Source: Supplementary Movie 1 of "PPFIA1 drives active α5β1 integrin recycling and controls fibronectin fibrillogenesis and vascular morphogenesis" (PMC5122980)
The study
The authors use primary human endothelial cells isolated from umbilical cord arteries, and zebrafish embryos, to study how the adhesion receptor α5β1 integrin and the matrix protein fibronectin move between the cell interior and the cell surface, and which proteins are involved.

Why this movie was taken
It is a live view of Golgi-derived membranes and adhesion sites in the same cell. An endothelial cell co-expresses ST-GFP (sialyltransferase, green), a marker of the trans-Golgi network that also labels vesicular carriers derived from it, and Cherry-vinculin (red), a component of sites where the cell adheres to the matrix. No knockdown is mentioned for this movie. It is a single two-colour view by TIRF microscopy (63× objective, 37 °C, glass-bottom dish, penetration depth set at 90 nm), which favours fluorescence close to the glass-facing membrane. There are 257 frames; the frame interval, total duration and scale are not given.

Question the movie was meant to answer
Where is the green Golgi marker found over time, how do green structures move, and how do their positions relate to the red adhesion sites?

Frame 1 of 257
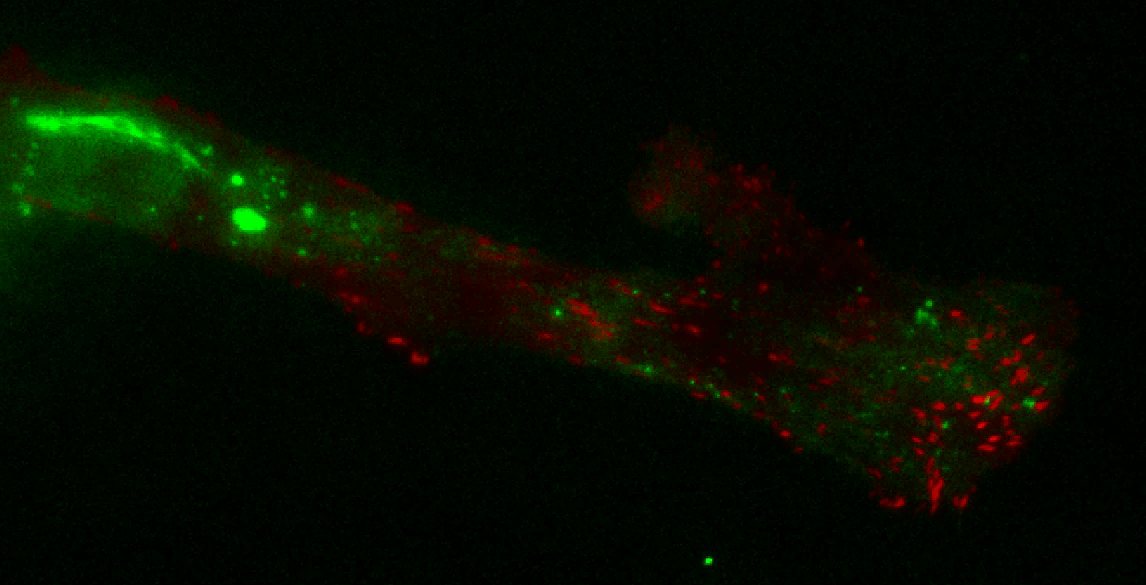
This endothelial cell has to deliver newly made and recycled proteins to the places where it grips its matrix. α5β1 integrin binds fibronectin outside the cell and couples to actin inside it through adaptors such as vinculin, which is recruited as adhesions come under tension. From other work, the trans-Golgi network sorts cargo into carriers that motors move along microtubules to the surface. The experiment asks whether such carriers reach the adhesion sites. ST-GFP marks the membranes, not integrin or fibronectin, so cargo can only be inferred.

The cell is strongly elongated. Its Golgi forms a continuous ribbon curving along one side of a smooth, dimmer oval that is probably the nucleus. Just beyond the ribbon, on the side facing the long extension, lie a large, intense ST-GFP body and smaller puncta; the body could be a detached Golgi element or a lysosome-like compartment. A ribbon this visible in TIRF is either close to the glass or bright enough to show through stray excitation.

Vinculin adhesions are small along the cell's margins and densest in the broad far end, many elongated as if under load. ST-GFP puncta already lie among them, far from the Golgi, consistent with long-range delivery, though one frame cannot show their origin or direction.

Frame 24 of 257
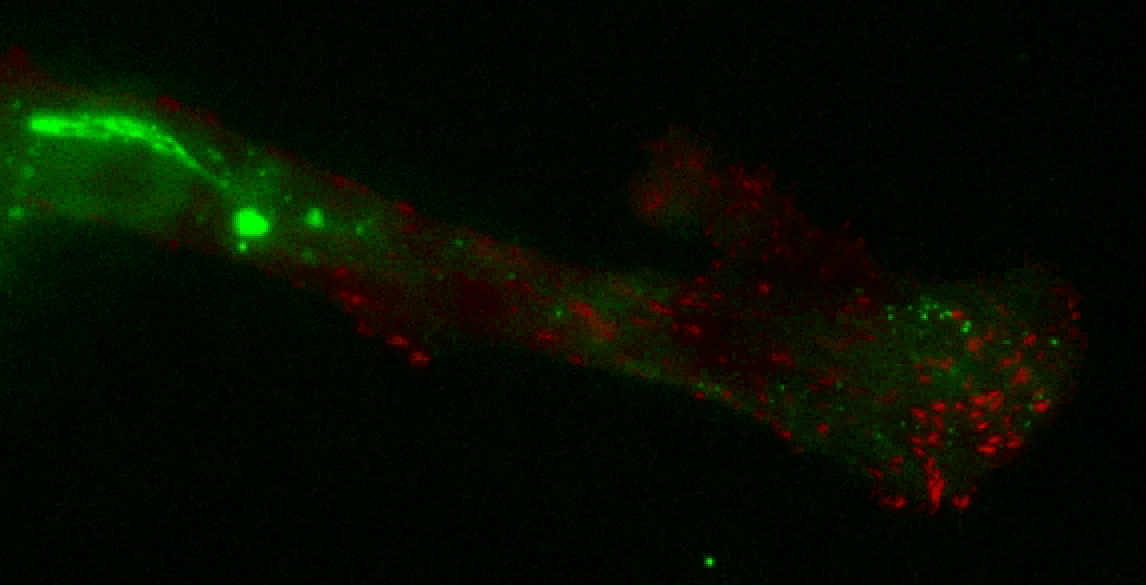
The Golgi stays anchored beside the nucleus while its membranes remodel. The end of the ribbon facing the extension draws out into a thin tail reaching almost to the large ST-GFP body. The bright punctum that lay between them dwindles and is no longer distinct, so it may have fused with the tail or left the TIRF field. The fine puncta beyond also become sparser, while one beside the large body becomes clearer. Motors pulling along microtubules probably shape the tail; no carrier is seen to detach from it.

In the broad far end, a tight cluster of ST-GFP puncta loosens into a scattered arc beside the adhesions, suggesting that these membranes are sorted or moved locally rather than only arriving from the Golgi. Most vinculin adhesions hold their positions, so carriers rearrange much faster than the grip sites. At the outermost margin, small vinculin spots become visible as the edge spreads slightly, consistent with new adhesions forming. Carrier fusion there is not shown.

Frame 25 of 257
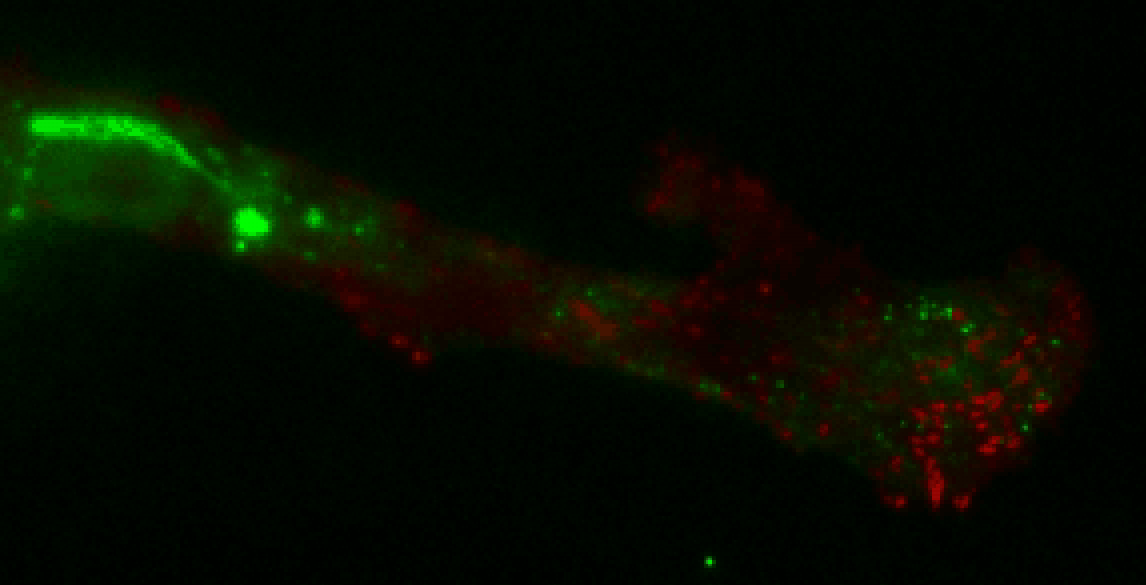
The Golgi and the main adhesions keep their arrangement over this single-frame step. The ribbon still tapers into a thin tail toward the large ST-GFP body, and the small punctum beside that body stays in place. The tail is therefore more than a one-frame glimpse of a passing carrier, but nothing is seen to detach from it or fuse with it.

In the broad far end, the arc of ST-GFP puncta largely holds, while a few fine puncta near the margin and along the extension look different. These may be carriers moving or entering the TIRF field, but one step cannot establish tracks. The larger vinculin adhesions stay put, as expected of sites anchored to the matrix. The broad end is now bordered by a dim, rounded vinculin rim lying clearly beyond its margin in frame 1. The edge has therefore spread since the start, probably as a thin actin-driven sheet, although this whole refreshed frame exposes accumulated growth rather than growth within one step. It is also coarser, so the fainter vinculin spots and slightly smaller side lobe cannot by themselves show disassembly or retraction.

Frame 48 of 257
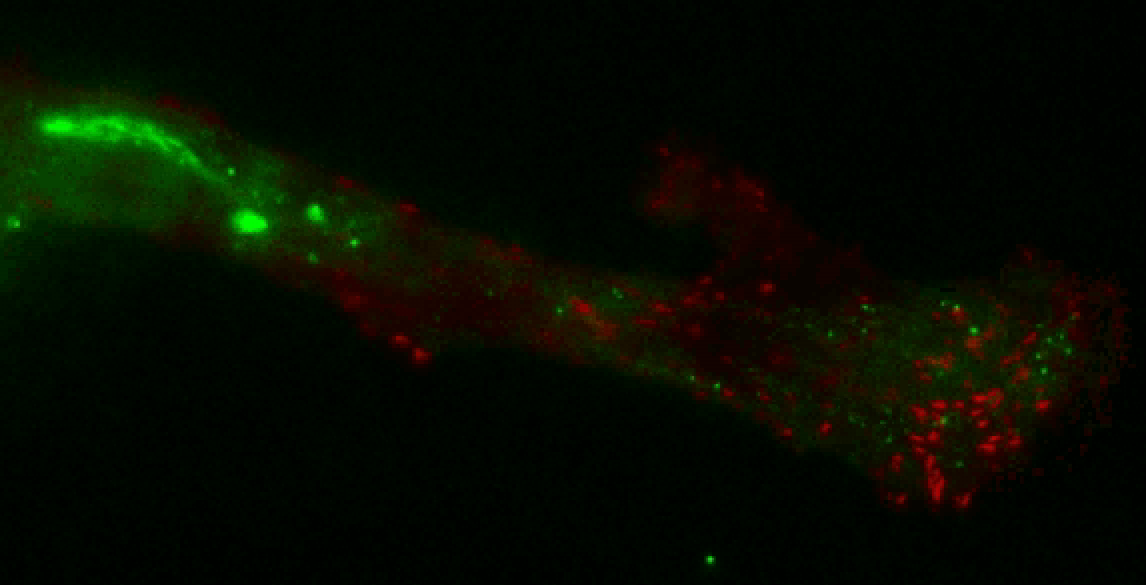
The cell is extending its broad far end. A faint vinculin-containing fringe appears beyond the old margin and widens steadily, probably a thin lamella driven by actin assembly. It holds no large adhesions yet, while the established ones behind it stay in place and could resist the push. Its ragged outline is partly compression, so its exact reach is uncertain.

ST-GFP puncta redistribute over the same period. The arc breaks up, and several puncta now lie among adhesions just behind the advancing edge. This fits microtubule transport toward the protrusion, but local movement or entry into the TIRF field would look similar, and fusion is not shown.

The Golgi ribbon appears as interwoven strands and loops, which the coarser frame 25 may have hidden. Its tail persists through most of the interval, then fades near its tip, where a distinct punctum appears. That could be a carrier budding off or one passing by. The small punctum beside the large body disappears, by fusion or by leaving the TIRF field.

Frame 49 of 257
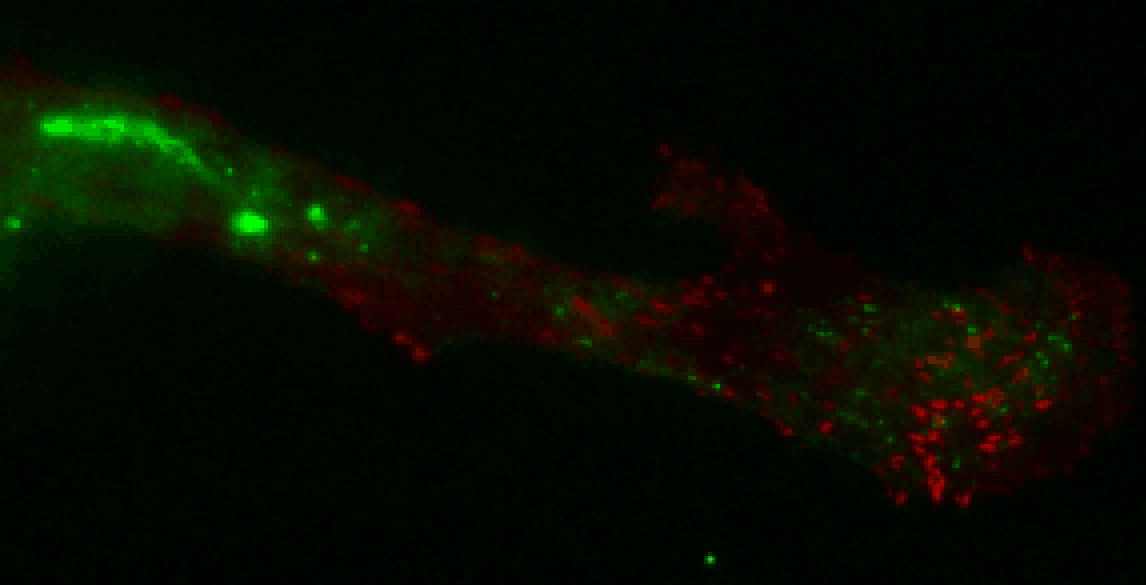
The cell pulls in its side lobe while its broad far end spreads. Compared with the equally coarse frame 25, the lobe has lost about a quarter of its vinculin-positive area and become narrower; the loss built up over the interval rather than in this one step. Such a lobe probably shrinks as its weak grip sites give way under actomyosin tension.

The broad end is bordered by a continuous, rounded lamella. A dim vinculin signal fills the zone beyond the established adhesions and ends in a smooth margin, so the ragged fringe in frame 48 was mostly compression. Small, faint vinculin spots dot the sheet and its rim, perhaps nascent adhesions under little tension, while the large adhesions behind it hold. A thin actin-driven sheet spreading ahead of mature grip sites would look like this.

ST-GFP puncta stay mainly behind the lamella, among and just in front of the older adhesions. The Golgi tail again reaches toward the large body, and the punctum at its tip remains exactly in place. It has been there for several frames, so it is a held membrane rather than a carrier caught passing; whether it budded from the tail is not resolved.

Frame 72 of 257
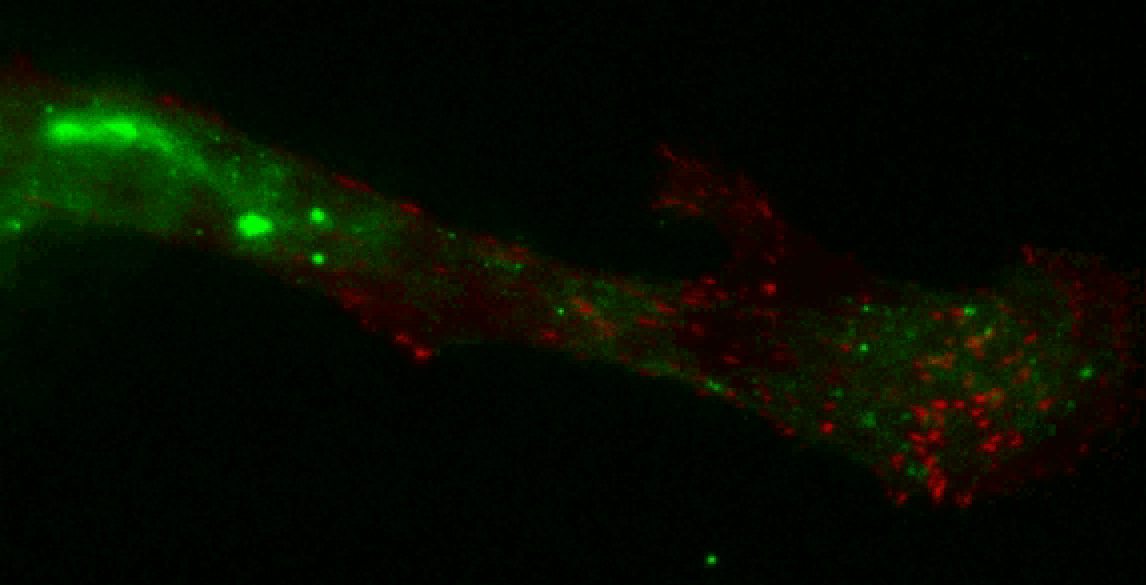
The Golgi stays anchored beside the nucleus, but its ribbon loses its sharp strands and the tail toward the large ST-GFP body fades into a broader haze. Vinculin adhesions midway along the extension grow crisper over the same frames, so the focus or TIRF layer has probably shifted toward the glass, leaving the deeper Golgi blurred; true reorganisation is not needed to explain the haze. The lower of two puncta beyond the body brightens in place, by gaining membrane or settling closer to the glass.

Along the extension, fine ST-GFP puncta become more numerous midway through the interval, then thin out, consistent with carriers passing through. In the broad end, many puncta lie among the adhesions early on, but fewer distinct ones remain and the diffuse signal looks stronger. Fusion could do this, but so could departure from the TIRF field or the same focus change; no fusion flash is seen. One punctum appears just ahead of the large adhesions in the first few frames, shifts slightly, then holds and brightens there, so some membrane is retained at the base of the lamella.

The large adhesions hold their positions, and the lamella edges forward to the limit of the field, so membranes again rearrange faster than grip sites.

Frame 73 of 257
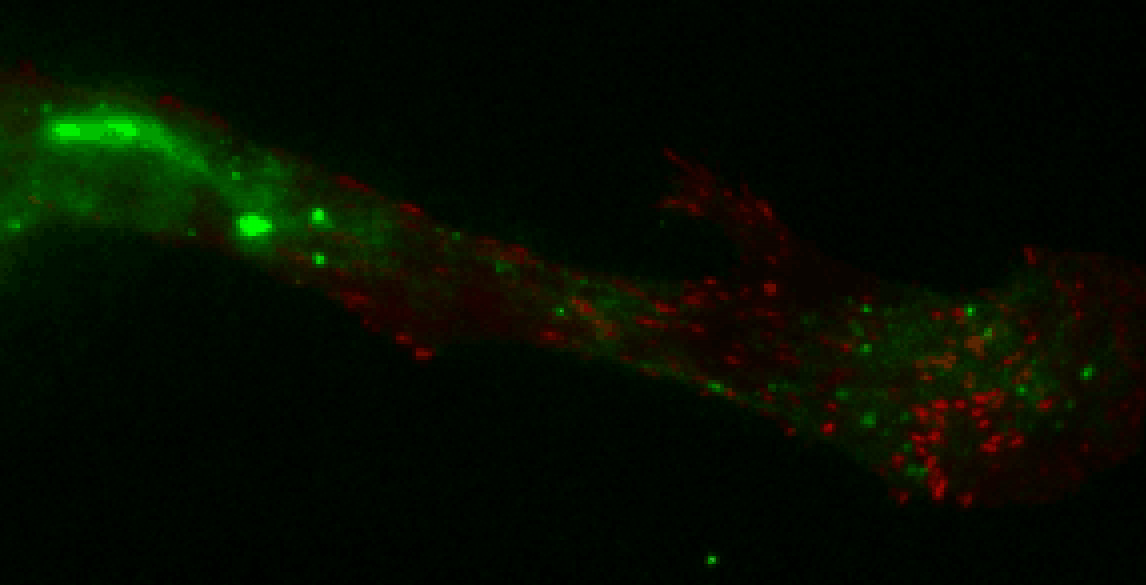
The side lobe goes on retracting while the lamella stays spread. Compared with the equally coarse frame 49, the lobe has lost another quarter of its vinculin-positive area, and its rounded end has become a few narrow streaks. The change built up over the interval and was hidden until this refreshed frame. Vinculin lined up along a withdrawing lobe is probably held on tensed actin bundles. The lamella forms a continuous sheet with a smooth margin that reaches the edge of the field and extends farther along the lower side than before, while the large adhesions behind it hold.

Most of the distinct ST-GFP puncta in the broad end also stay put, including one directly beside a vinculin adhesion and one isolated near the lamella. Such membranes may be docked, paused or held by local cytoskeleton, but proximity alone does not show delivery. Another punctum among the adhesions becomes clearer, either by short-range movement or by approaching the glass.

The Golgi ribbon keeps its blurred form and tapering tail. A punctum between the tail and the large body becomes more distinct and could be a carrier, but no detachment is seen.

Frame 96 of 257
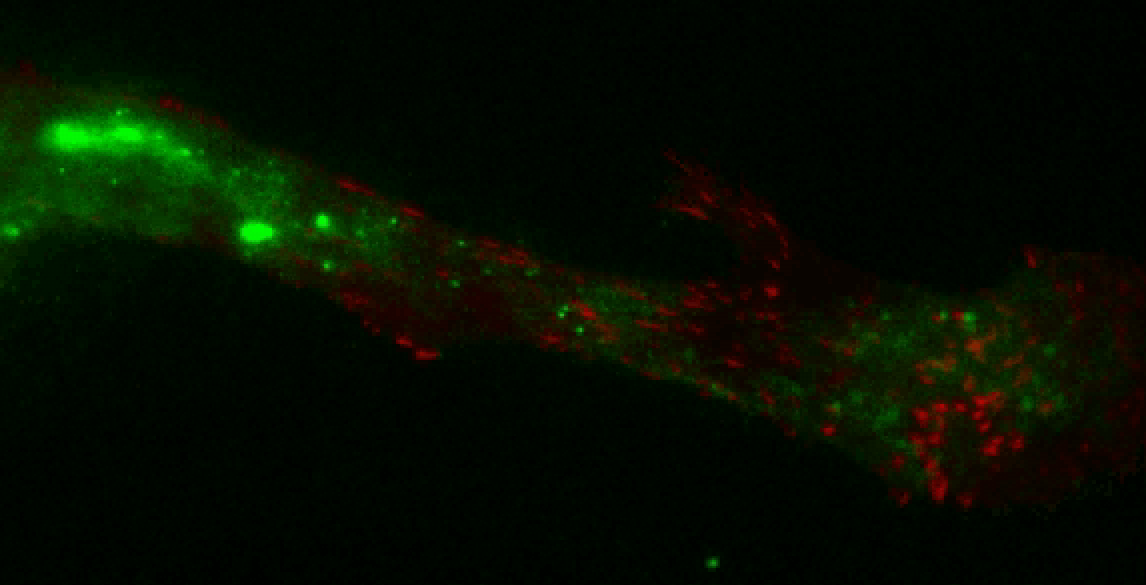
The Golgi keeps its place beside the nucleus while its outer membranes remodel. The tail toward the large ST-GFP body shortens and fades into a beaded stub by the end of the interval, as if the thin membrane were breaking into smaller elements, pulling back or lying out of focus. Small puncta come and go beyond the tail tip, along the ribbon's outer side and later over the nucleus. Some may be newly budded carriers, but no detachment is seen, and entry into the TIRF field would look the same.

Midway along the extension, one ST-GFP punctum stays near vinculin adhesions throughout, as it has since well before this interval, and a second joins it by the end. This suggests a tethered membrane, possibly met by a newcomer. In the broad end, distinct puncta fade into a patchier signal. The isolated one near the lamella holds until about frame 80 and is gone within a few frames, so it was retained there for roughly 30 frames in all before it fused, moved or left the TIRF field. The large adhesions barely move, again outlasting most of the membranes around them.

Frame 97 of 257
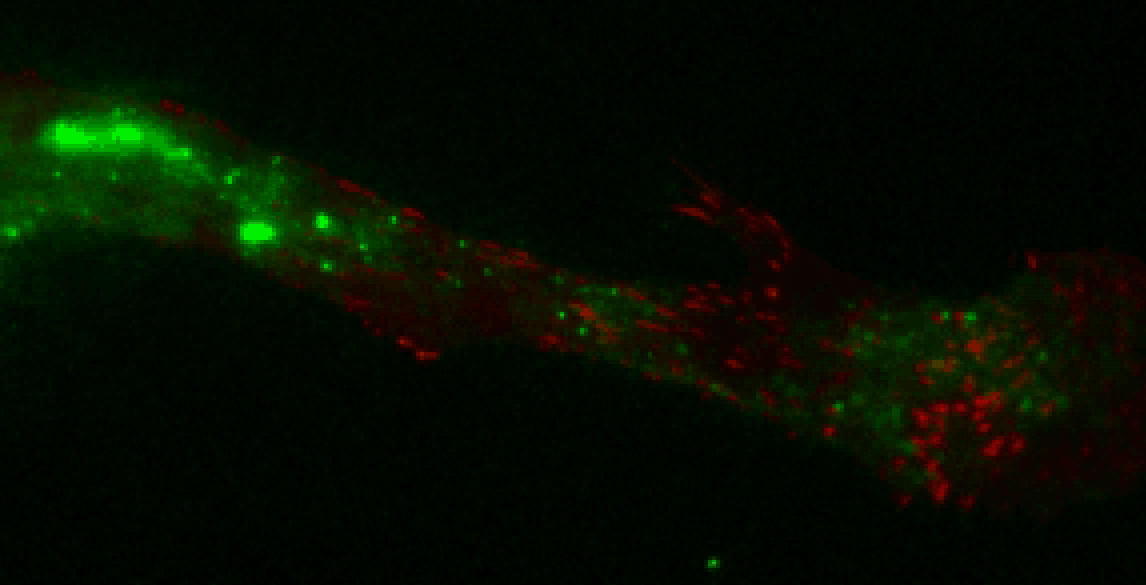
The Golgi keeps its place and overall form over this single-frame step, but small ST-GFP membranes just beyond its shortened tail become more distinct. Two neighbouring puncta stand out in the gap between the tail and the large body, and another sharpens near the adjacent cell margin. Faint spots already lay at or beside these sites, so they are more likely to be existing membranes moving slightly or settling closer to the glass than carriers released within one frame. Their position fits the idea that the tail is breaking into smaller elements, but no separation is seen, and the coarser frame may sharpen weak spots.

Midway along the extension, the punctum near vinculin adhesions and its recent neighbour both remain, so the pairing outlasts one frame, as expected if they are paused or tethered. Other fine puncta nearby look clearer, with no readable direction. The large adhesions hold. Against the equally coarse frame 73, the side lobe has shrunk by nearly another third, leaving thin vinculin streaks, so its withdrawal continues, although it accumulated over the interval rather than in this step.

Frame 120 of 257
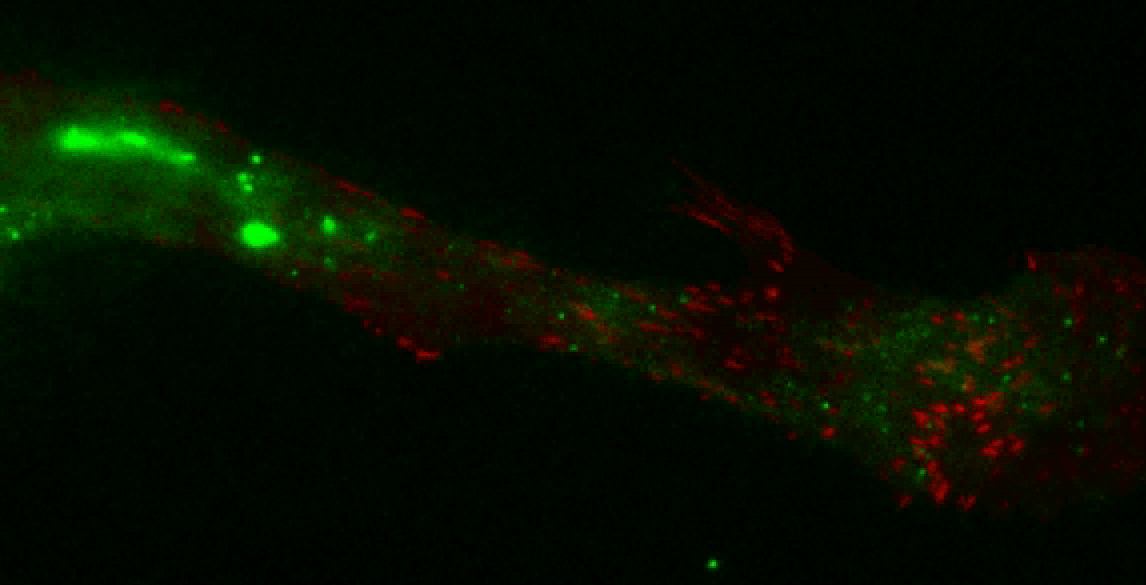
The cell moves an ST-GFP membrane outward along its extension to a grip site. From about frame 114, one punctum advances toward the broad end in small steps over some six frames and comes up against a row of vinculin spots. A motor-driven carrier on a microtubule would look like this; its cargo and any fusion remain unknown. Nearby, the earlier paired puncta separate and one is lost, while the other stays, so only one was briefly tethered.

ST-GFP membranes also appear in the leading lamella, ahead of the mature grip sites. By the end of the interval, several discrete puncta are scattered through this sheet, where few or none were distinct before, while the patchy signal among the older adhesions thins. Their paths are not resolved, and settling into the TIRF field is possible.

The Golgi ribbon becomes narrower and ends in a defined tip as the haze beyond it clears, partly perhaps because focus recovers. In the gap, membranes gather into a bright, persistent pair beside the large body, joined late by a third punctum near the cell margin. This fits a tail that has pulled back or broken up, though no detachment is seen. The main adhesions hold.

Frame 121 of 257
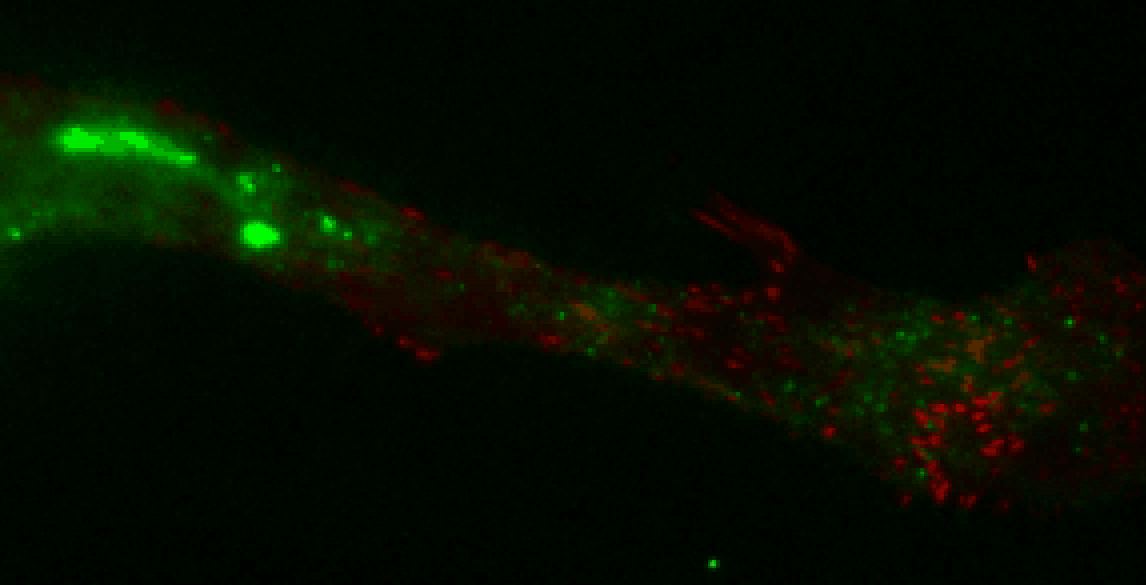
One small ST-GFP membrane beyond the Golgi probably moves toward the extension. The punctum that had appeared near the cell margin is gone from its place, and a dimmer one lies a short distance farther along that margin. A carrier on a microtubule would do this, although one membrane leaving the TIRF field as another enters would look the same. Farther out, a small punctum appears beside the bright one beyond the large body. It could have split off or arrived, but no separation is seen.

The pair in the gap stays put, so its members are probably held or paused while a neighbour changes. A faint band still runs from the Golgi tip toward the large body, so the tail may persist as a thin or deeper connection, which weakens my reading that it had pulled back or broken up.

Several lamellar puncta and the large adhesions hold their positions. Against the equally coarse frame 97, the side lobe is shorter and reduced to a narrow bundle of vinculin streaks, so its retraction continues, while the small vinculin spots in the lamella are more distinct. Grip is probably shifting from the withdrawing lobe to the advancing sheet.

